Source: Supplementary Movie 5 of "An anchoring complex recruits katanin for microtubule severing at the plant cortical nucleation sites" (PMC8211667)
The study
The authors image fluorescently tagged proteins at the cortex of living Arabidopsis cells, in wild type and mutants, to ask what the proteins Msd1 and Wdr8 do at sites where cortical microtubules are nucleated.

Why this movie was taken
It is the wild-type member of a wild-type/wdr8 mutant pair. Msd1a-GFP, expressed from its native promoter, is shown in greyscale; microtubules are not shown. The cells are probably cotyledon pavement cells (from the methods). The cortex was imaged by confocal microscopy every 2 s for 302 s, and kymographs were made across the image from top to bottom. The frame count and size (256 frames, 256 x 150 pixels) suggest that each frame is one kymograph: horizontal is position, vertical is time (about 2 s per pixel row, probably running downward), and successive frames step through the cell image. Playback is then not real time. A signal staying in place would draw a vertical line, and a brief one a short mark. No scale bar or clock is given.

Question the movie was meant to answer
Where does Msd1a-GFP signal appear at the wild-type cortex, and how long does it stay in place?

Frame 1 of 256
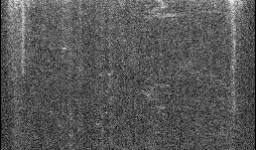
Acentrosomal plant cells nucleate microtubules at scattered cortical sites, mostly from γ-tubulin complexes docked on existing microtubules, and katanin later frees the daughter microtubule [PMC10095862]. Msd1 and its partner Wdr8 are conserved: they anchor minus ends at fission yeast spindle poles and tether microtubules to animal centrosomes. In Arabidopsis they join the site after the γ-tubulin complex, hold the daughter's minus end and recruit katanin [PMC10095862]. In the study's two-colour companion movie, Msd1a sits at one branch for about 120 s and leaves as the daughter detaches. Here Msd1a-GFP, at native expression, asks where Msd1 joins cortical sites when Wdr8 is present and how long it stays.

With time running downward in each kymograph, this first strip of cortex shows little stable Msd1a. Across most of it the protein gives only diffuse signal, probably a cytoplasmic pool plus noise, with a few compact marks lasting seconds that could be short visits. Near each end of the strip, a signal present from the start holds its position for roughly 150 and 220 s, fading within a general dimming that is probably bleaching. These lie within bands along the cell edges, so edge cytoplasm or autofluorescence is as plausible as anchored Msd1a. Without a microtubule channel, none of these signals can be assigned to nucleation.

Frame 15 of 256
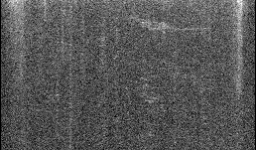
A long, bent strand of labelled material, probably a cytoplasmic strand, sweeps through the cortex beside these strips, behaviour unlike an anchored nucleation complex. It bends into view from about 30 to 40 s, carries a swollen knob, then straightens at about 48 to 60 s and reaches toward the cell edge, leaving the plane by about 70 s. In the newest strip its moving bend gives the sideways drift from about 35 s, and its straightened length gives the nearly horizontal streak near 58 s. Neighbouring strips show the same pattern because the strand is long, so the streak marks an extended body lying along the strip rather than one particle racing across it.

Docked Msd1a looks different. One compact signal near a margin holds its place for roughly 40 s from the start and then stops abruptly, a good candidate although its beginning was missed. Another, also visible in the preceding strip, appears at about 70 s and lasts around a minute, but barely clears the noise.

Signal at both ends recurs in every strip, favouring cytoplasm or wall along the cell margins over isolated anchored sites, although sharper lines within it differ between strips.

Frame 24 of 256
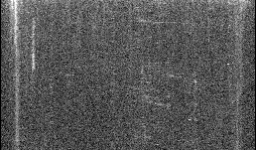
Msd1a now shows the behaviour expected of a docked protein: it arrives at a compact cortical site, holds nearly still, then leaves. Near one margin, a signal appears at about 80 s, strengthens and stays for roughly 210 s before ending abruptly after a slight sideways drift. A few strips away, a second runs from about 40 to 140 s. Close to the first site, an earlier spot already present at the start vanishes by about 40 s. Each spans only a few strips, so these are puncta. Onset during imaging cannot be bleaching, and sharp ends suggest release of a cluster, though a punctum moving in and out of focus could mimic both.

The second stay is similar to the roughly 120 s that Msd1a spends at a branch site in the companion two-colour movie. The 210 s stay is longer, so that site may release its microtubule late, host successive events, or hold Msd1a for another reason. Sharp lines with abrupt ends also emerge within that margin, so my earlier cytoplasm-or-wall reading needs softening: some of it may be anchored Msd1a. The sweeping strand's track thins.

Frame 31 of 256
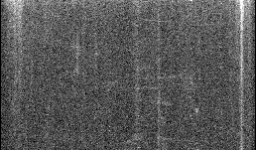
Msd1a at one site does not stay perfectly still: it creeps across the cortex, then is lost. The punctum I timed at about 40 to 140 s continues through the next three strips, with progressively later onsets (roughly 50 to 95 s) but a shared end near 182 s. The 140 s end was therefore the spot leaving that strip, not release; the shared later end fits genuine release. Its total stay is about 140 s, so a single strip can understate residence. The cell as a whole stays within a fraction of one strip, so this creep belongs to the site itself, as when a complex rides on a shifting microtubule.

In the newest strip, a fainter signal holds from about 60 to 150 s, while another persists nearly throughout but weakly, crossed by short streaks from mobile material. A straight line at the far margin lasts the whole recording, more than twice the 120 s branch-site stay in the companion movie, so wall or autofluorescence remains plausible alongside stable Msd1a.

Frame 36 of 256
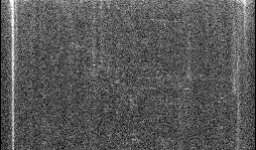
Msd1a gives its clearest docking event so far: a compact cluster joins the cortex at about 52 s, holds one position for about 105 s with no visible creep, and is lost within a few seconds at about 157 s. Its signal stays nearly level throughout, peaks in the middle strips, weakens on either side and is absent from the newest strip, so this is a small spot; the faint 60 to 150 s signal I noted in the last strip was its edge. Such stillness suggests attachment to a fixed cortical site or stable microtubule, and its brightness suggests many Msd1a copies, probably joining and leaving together. A brief, slanting mark near 220 s elsewhere shows that other labelled material moves and leaves within about 15 s.

In the newest strip, two very faint signals also end near 150 to 160 s. A cell-wide focus shift is unlikely, because the cluster that arrived at about 80 s in earlier strips and the creeping one lost near 182 s both hold through this time. Whether the cluster sat at a nucleation site remains unknown.

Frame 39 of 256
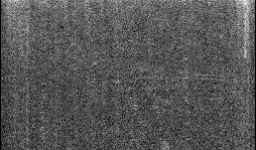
Individual Msd1a sites behave independently here. Near one margin, a compact signal already present at the start stays almost still, then drops out within a few seconds at about 117 s, at the same time in the two newest strips. Gradual dimming before that could be bleaching, but so sharp an end points to release of a cluster or local loss of focus. Its stay is therefore at least about 117 s, and its end does not coincide with the losses near 150 to 160 s.

At the opposite margin, another line that lasts the whole recording is strong in one strip, weaker in the next and then gone. It is a small spot, either very stably anchored Msd1a or an autofluorescent particle. The full-length line seen earlier at the first margin has also faded within these strips, so neither needs a continuous wall to explain it.

Between the margins no stable docking stands out. A streak near 155 s recurs across strips because a diffuse patch and a thin strand of mobile material pass through the cortex; compact clusters elsewhere keep their brightness meanwhile, so the streak does not mark a focus change.

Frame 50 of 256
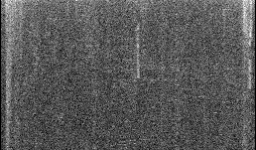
Msd1a docks at several further compact sites in the cell interior, and some of these visits share timing. Two well-separated puncta appear close together in time, at about 46 to 52 s, and are both lost near 155 to 160 s; in the newest strip only one remains, fainter, as the strip passes its edge. The cluster I called the clearest docking event had almost the same start and end. A cell-wide focus change is a poor explanation, because the cluster first seen at about 80 s near the margin keeps its brightness through 155 s. Coincidence among many independent sites, or some shared local change, remains possible.

Other sites keep their own schedules, favouring real local turnover: one bright punctum is present from the start and gone by about 70 s, another lasts from about 35 to 100 s, and a third brightens at about 14 s and dims in stages from about 30 s, leaving a weak signal. One of the paired puncta steps slightly sideways near 80 s while its partner stays still. That argues against stage drift and suggests that its attachment, perhaps a microtubule, shifted locally.

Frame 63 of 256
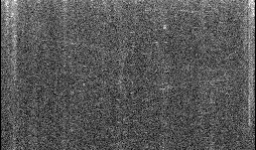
Msd1a makes another discrete cortical visit, and its timing removes much of the doubt about the earlier ones. A compact cluster in the cell interior joins at about 106 s, stays almost motionless for some 90 s, and is lost abruptly near 196 s. It is essentially gone within two strips, as expected of a small docked complex. It lies only about nine strips from one of the puncta lost at 155 to 160 s, almost in line with it, and holds steady while that neighbour vanishes. Neither a cell-wide nor a regional focus change would remove one and spare the other, so the neighbour was probably released. The cluster also keeps its place while faint streaks, probably cytoplasmic material, sweep past at about 175 s.

Near the margins, sites also follow separate schedules: one signal lasts from the start to about 39 s, another to about 209 s, and a third appears near 187 s and outlasts the recording, so its stay is only a minimum. The newest strip's interior holds no clear long docking, only a spot near 54 s that slides a little during its roughly 14 s, more like passing material than a failed attachment.

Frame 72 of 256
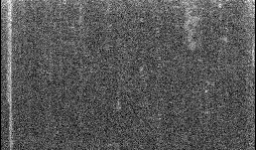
Msd1a makes a sharply bounded cortical visit: a compact cluster in the cell interior joins at about 171 s, stays nearly fixed for roughly 75 s and vanishes within a few seconds near 248 s. It is absent a few strips to either side, and in its last strip it brightens only after about 210 s, because it creeps about one strip before its loss. Abrupt onset and loss suggest a preassembled complex docking and leaving whole. A marginal signal opposite is lost at nearly the same time, but another marginal line continues, arguing against whole-field defocus.

That line lasts the full recording with slight creep and emerges over only a few strips, so it is another compact, very stable site or an autofluorescent particle. Elsewhere, a short, rod-shaped body, several times longer than a punctum and probably an organelle, stays in one area from the start and pivots slowly. Different strips therefore lose it at different times (about 80 to 102 s) until it leaves the plane at about 100 s. A faint 20 s stay near 200 s could be a short Msd1a visit.

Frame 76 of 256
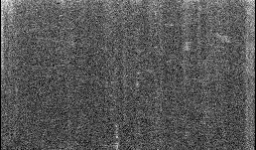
Msd1a appears to return to nearly the same cortical site. A compact cluster joins the cell interior at about 250 s and stays fixed to the end, so its residence is at least about 50 s. It shows in the three newest strips with the same onset, despite overall dimming. Within a strip or two, almost in line with it, are the roughly 20 s stay near 200 s and another signal lost by about 18 s. One persistent site or microtubule may capture Msd1a repeatedly, though separate neighbouring sites, or one complex leaving and re-entering focus, could look similar.

The full-length marginal line fades out within a few strips, confirming a compact source, but its nature stays open. Two fainter interior lines, each lasting over 100 s, could be weakly loaded Msd1a sites.

The pivoting rod-shaped body now ends near 102 s in every strip that still crosses it, as expected when one organelle leaves the plane all at once.

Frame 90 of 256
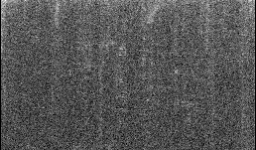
Mobile material now dominates this part of the cell, and Msd1a gives fewer clear docking events. A short rod-shaped body, much longer than a punctum and probably an organelle, slides and pivots from the start until it leaves the plane at about 46 to 50 s. It keeps that path across the latest strips. A neighbouring signal that stays nearly still until about 54 s is also no punctum: it extends over some 20 strips as a curved strand that flexes and then breaks up, so its straight trace is not Msd1a docking. Because the cell itself does not drift, both bodies move within it.

In earlier strips, an irregular patch at about 100 to 104 s gives a sideways streak, then resolves into two small bodies that linger for some 30 s. A short stationary trace alone therefore does not prove docking. Recurring streaks near 210 to 230 s reinforce that caution.

The possible returning cluster was gone within two strips, supporting a compact source. The remaining docking candidate is a faint signal lasting to about 103 s; it began before imaging, so its stay is a minimum, and it barely clears the noise.

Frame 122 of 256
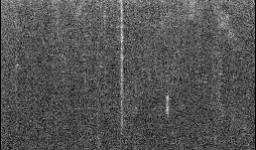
Msd1a makes a strong interior visit about twenty strips back: a bright, compact cluster arrives at about 162 s, brightens, stays nearly fixed with only about one strip of creep, and is lost near 280 s, some 115 s later. Several other intervening strips hold only weak signals.

The newest strip then shows two very different residence times side by side. In the cell interior, one compact signal is present from the start. It fades here near 260 s, but the next-brightest part of the same spot lies beside this strip, so slow creep as well as bleaching may dim it. It is absent five strips earlier, so it is small, and a stay this long suggests either exceptionally stable anchoring or an autofluorescent particle.

A neighbouring cluster arrives abruptly at about 190 s, stays nearly fixed for roughly 40 s, and is lost near 235 s. The long-lived signal continues through both changes, arguing against a whole-field focus shift. No sideways streak leads in or out, so brief Msd1a docking is a good explanation here. Near one margin, a broad blob drifts sideways at about 30 to 75 s, probably an organelle.

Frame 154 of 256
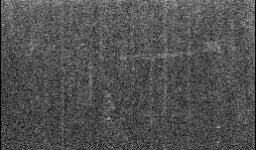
Msd1a now makes several strong interior visits that overlap in time but not in schedule. One compact cluster arrives abruptly at about 113 s, stays fixed for roughly 90 s and is lost within seconds near 206 s. Another, equally bright, loads gradually from about 90 to 150 s, holds one position and is lost near 212 s; its edge is the faint line lasting from about 125 s in the newest strip. A third, present from the start, leaves near 156 s. Each is absent a few strips away, so many copies probably sit at one small site and leave together.

Two clusters move a little. One, arriving near 165 s, shifts after about 205 s but lasts to about 250 s. Another, from about 186 to 272 s, creeps diagonally by about four spot-widths' worth of strips at most, while its neighbours stay put, as a complex on a shifting microtubule might. It and a 196 to 234 s visit resemble the 40 s visit of the last note in onset, but clusters already present near 190 s keep their brightness, so no focus shift is needed.

Near one margin, a broad body stretches into a long strand that runs inward at about 100 to 116 s, probably streaming cytoplasm or an organelle. It passes directly over docked clusters without displacing them, as expected if they are anchored.

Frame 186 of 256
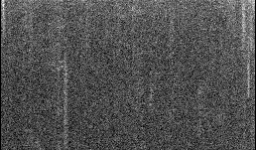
Msd1a returns repeatedly to one compact site near a margin: in one strip it visits from about 152 to 184 s, again at about 202 to 218 s, when it is brightest, and more weakly from about 242 s to the end, each time at the same position. One anchored site or microtubule probably captures it again, though a single complex dipping out of focus could look similar.

Two longer visits start nearly together and end apart. One interior cluster joins at about 88 s, stays fixed for roughly 110 s and is lost abruptly near 199 s. Another, near the margin, arrives at about 84 s, dims partway from about 155 s and leaves near 266 s; it may shed copies before final release. Both are absent five strips away, so they are small, and their separate losses favour separate release. A neighbouring site holds signal from about 74 to 141 s and again, in line, late in the recording, a second candidate for recapture.

In the newest strip, a fainter interior signal begins near 103 s and persists almost to the end. Sideways material meets it near 120 to 140 s, but it stays put, as an anchored complex would. Other stays of roughly 30 s show that residence varies widely.

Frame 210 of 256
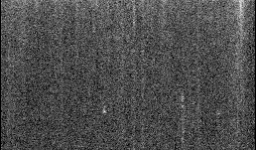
Msd1a keeps exchanging at separate cortical sites rather than occupying a continuous array. In the cell interior, one compact cluster present from the start is lost abruptly near 77 s, and another several strips on near 86 s. Both hold nearly still until then, so each probably leaves as a unit, but their full residence is unknown because they docked before imaging. A few strips before them, another visit runs from about 158 to 230 s, brightest near 185 s.

Other sites load late: one gains signal at about 245 s and keeps it to the end, and a bright one arrives at about 190 s and lasts to the end. In the newest strip, a weaker, patchy signal at a different position begins near 186 s, fades by about 215 s and returns weakly at about 256 to 280 s. Although several onsets fall near 190 s, clusters already docked elsewhere show no step in brightness then, so separate arrivals are a better reading than a focus shift. A bright spot lasting only some 15 s near 220 s could be failed docking or passing material.

The persistent interior signal from the last note is gone four strips on, supporting a compact source.

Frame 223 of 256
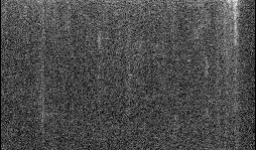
Msd1a keeps making short, discrete visits here, against one far more persistent signal near a margin. A small interior cluster joins at about 115 s and is lost near 157 s. Its position and timing match two strips earlier, which fits a real stay of roughly 40 s better than noise, although the slight sideways wander could mean loose attachment. Other visits follow separate schedules: one lasts from about 62 to 99 s in the newest strip, and another is lost near 107 s eleven strips back. In that earlier strip a separate, fainter site holds signal from about 186 to 228 s.

The marginal signal lasts to about 235 s in one strip and to the end two strips on, then is largely gone after two more. It is probably one compact source that crept between strips, either stably anchored Msd1a or an autofluorescent particle. A marginal signal in the newest strip ends abruptly near 90 s, as release would, while an interior line persists for over 200 s.

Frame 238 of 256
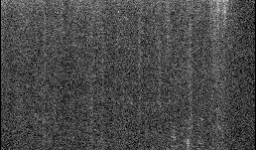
Msd1a shows that one site can first load heavily and then hold a weaker signal for minutes. An interior cluster joins at about 66 s, is brightest until about 145 s, and continues at the same position at less than half that strength, with weak stretches, to about 275 s. Two strips on, a dimmer signal lies in line with a similar onset, and two strips later it is no longer clear, so the source is compact. Because it arrives during imaging, a fixed autofluorescent particle is unlikely; the drop could be partial release of Msd1a copies with a remnant still anchored, weak recapture, or slight movement out of the focal plane. Its measured position does not shift.

A second cluster two strips before it, but well apart along the strip, joins at about 76 s and fades to about 178 s, a complete stay of about 100 s. The short 62 to 99 s visit in the last note is brighter one or two strips on with the same timing, which confirms a real stay of about 40 s.

In the newest strip, a weak interior signal holds from about 45 s nearly to the end. Bright patches joining it after about 275 s resemble the sideways streak near 260 s a few strips earlier, so they are probably mobile material.

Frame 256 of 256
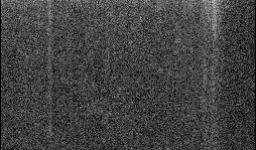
Msd1a is still being recruited late in the recording, and it can load gradually as well as all at once. One interior cluster appears near 204 s, brightens while holding still, and is lost abruptly at about 283 s. A neighbour in the same strip gives a weak signal near 190 to 200 s, then loads strongly at about 237 s and stays to the end. Six strips back, another site shows a brief signal near 229 to 243 s, then a return at about 264 s in the same place, so a failed first attachment or recapture is possible. These bright arrivals against a bleached background probably bring less-bleached protein from elsewhere.

Near one margin, a sharp line lasting almost throughout is gone three strips later, so it is compact. The last strip holds a steady but weak signal in the cell interior until about 275 s, its identity uncertain.

Overall, wild-type Msd1a visits scattered cortical sites for tens of seconds to minutes; Wdr8's role needs the mutant comparison.

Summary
Acentrosomal plant cells nucleate microtubules at scattered cortical sites. In this wild-type cortex, Msd1a-GFP forms small puncta that come and go rather than a continuous array. Each frame is a kymograph of one strip, and together they rebuild one cell surface between two edges. Many Msd1a puncta appear within seconds, hold nearly still and disappear abruptly. Complete visits include about 52 to 157 s, 90 to 212 s, 106 to 196 s, 113 to 206 s and 162 to 280 s. Near one margin, a visit beginning at about 80 s lasts roughly 210 s.

Sites keep separate schedules, suggesting local recruitment and release. Some starts and ends coincide near 52, 155 to 160 and 190 s, but other clusters keep their brightness then, so whole-field focus shifts are unlikely. The cell does not drift, so the creep of a few clusters is their own.

Other labelled material moves through the cortex as long strands, rod-shaped bodies and blobs, probably cytoplasm and organelles. Some compact signals last almost throughout and could be stable Msd1a or autofluorescent particles. Overall signal dims, probably through bleaching.

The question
The movie largely answers this. Msd1a-GFP appears at scattered compact sites in the cell interior and within bands along the margins. Among about 30 complete interior stays of 20 s or more, the median is about 85 s and the longest about 210 s. Examples lie at frames 33, 57, 103, 142, 151 and 164; frame 76 shows a late arrival still present at the end.

Stays already under way at the start or unfinished at the end are only minimum values, and very long stays are underrepresented. In the paired wdr8 movie the edge bands remain, but interior puncta are almost absent, so stable docking here probably needs Wdr8; each movie shows only one cell. Without microtubules, this movie cannot show which puncta are nucleation sites, but in the companion two-colour movie Msd1a sits at a branch for about 120 s, within the range seen here.

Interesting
First, Msd1a clusters often leave within seconds. In the companion movie Msd1a goes as the daughter microtubule detaches, and Msd1–Wdr8 is known to recruit katanin for that release [PMC10095862], so an abrupt end may mark severing. Confidence is moderate. Imaging Msd1a, katanin and microtubules together would test whether each loss follows detachment.

Second, around frames 229 to 233 a site loads at about 66 s, is brightest until 145 s, then weakly persists to about 275 s. Msd1a might be partly released while a remnant stays anchored. Confidence is low to moderate: the site does not creep away, but it could leave the focal plane slightly. Fast z-stacks with calibrated, bleach-corrected intensity could separate these.

Third, signals recur at the same position near frames 168, 177, 231 and 244, and more loosely near 76. Such returns are more frequent than randomly placed visits would give, so some sites may capture Msd1a repeatedly. Confidence is moderate, since one site supplies many of the returns and brief dropouts of one complex would look similar. Longer recordings with γ-tubulin and microtubule labels would show whether returns follow new nucleation on the same stretch of microtubule.

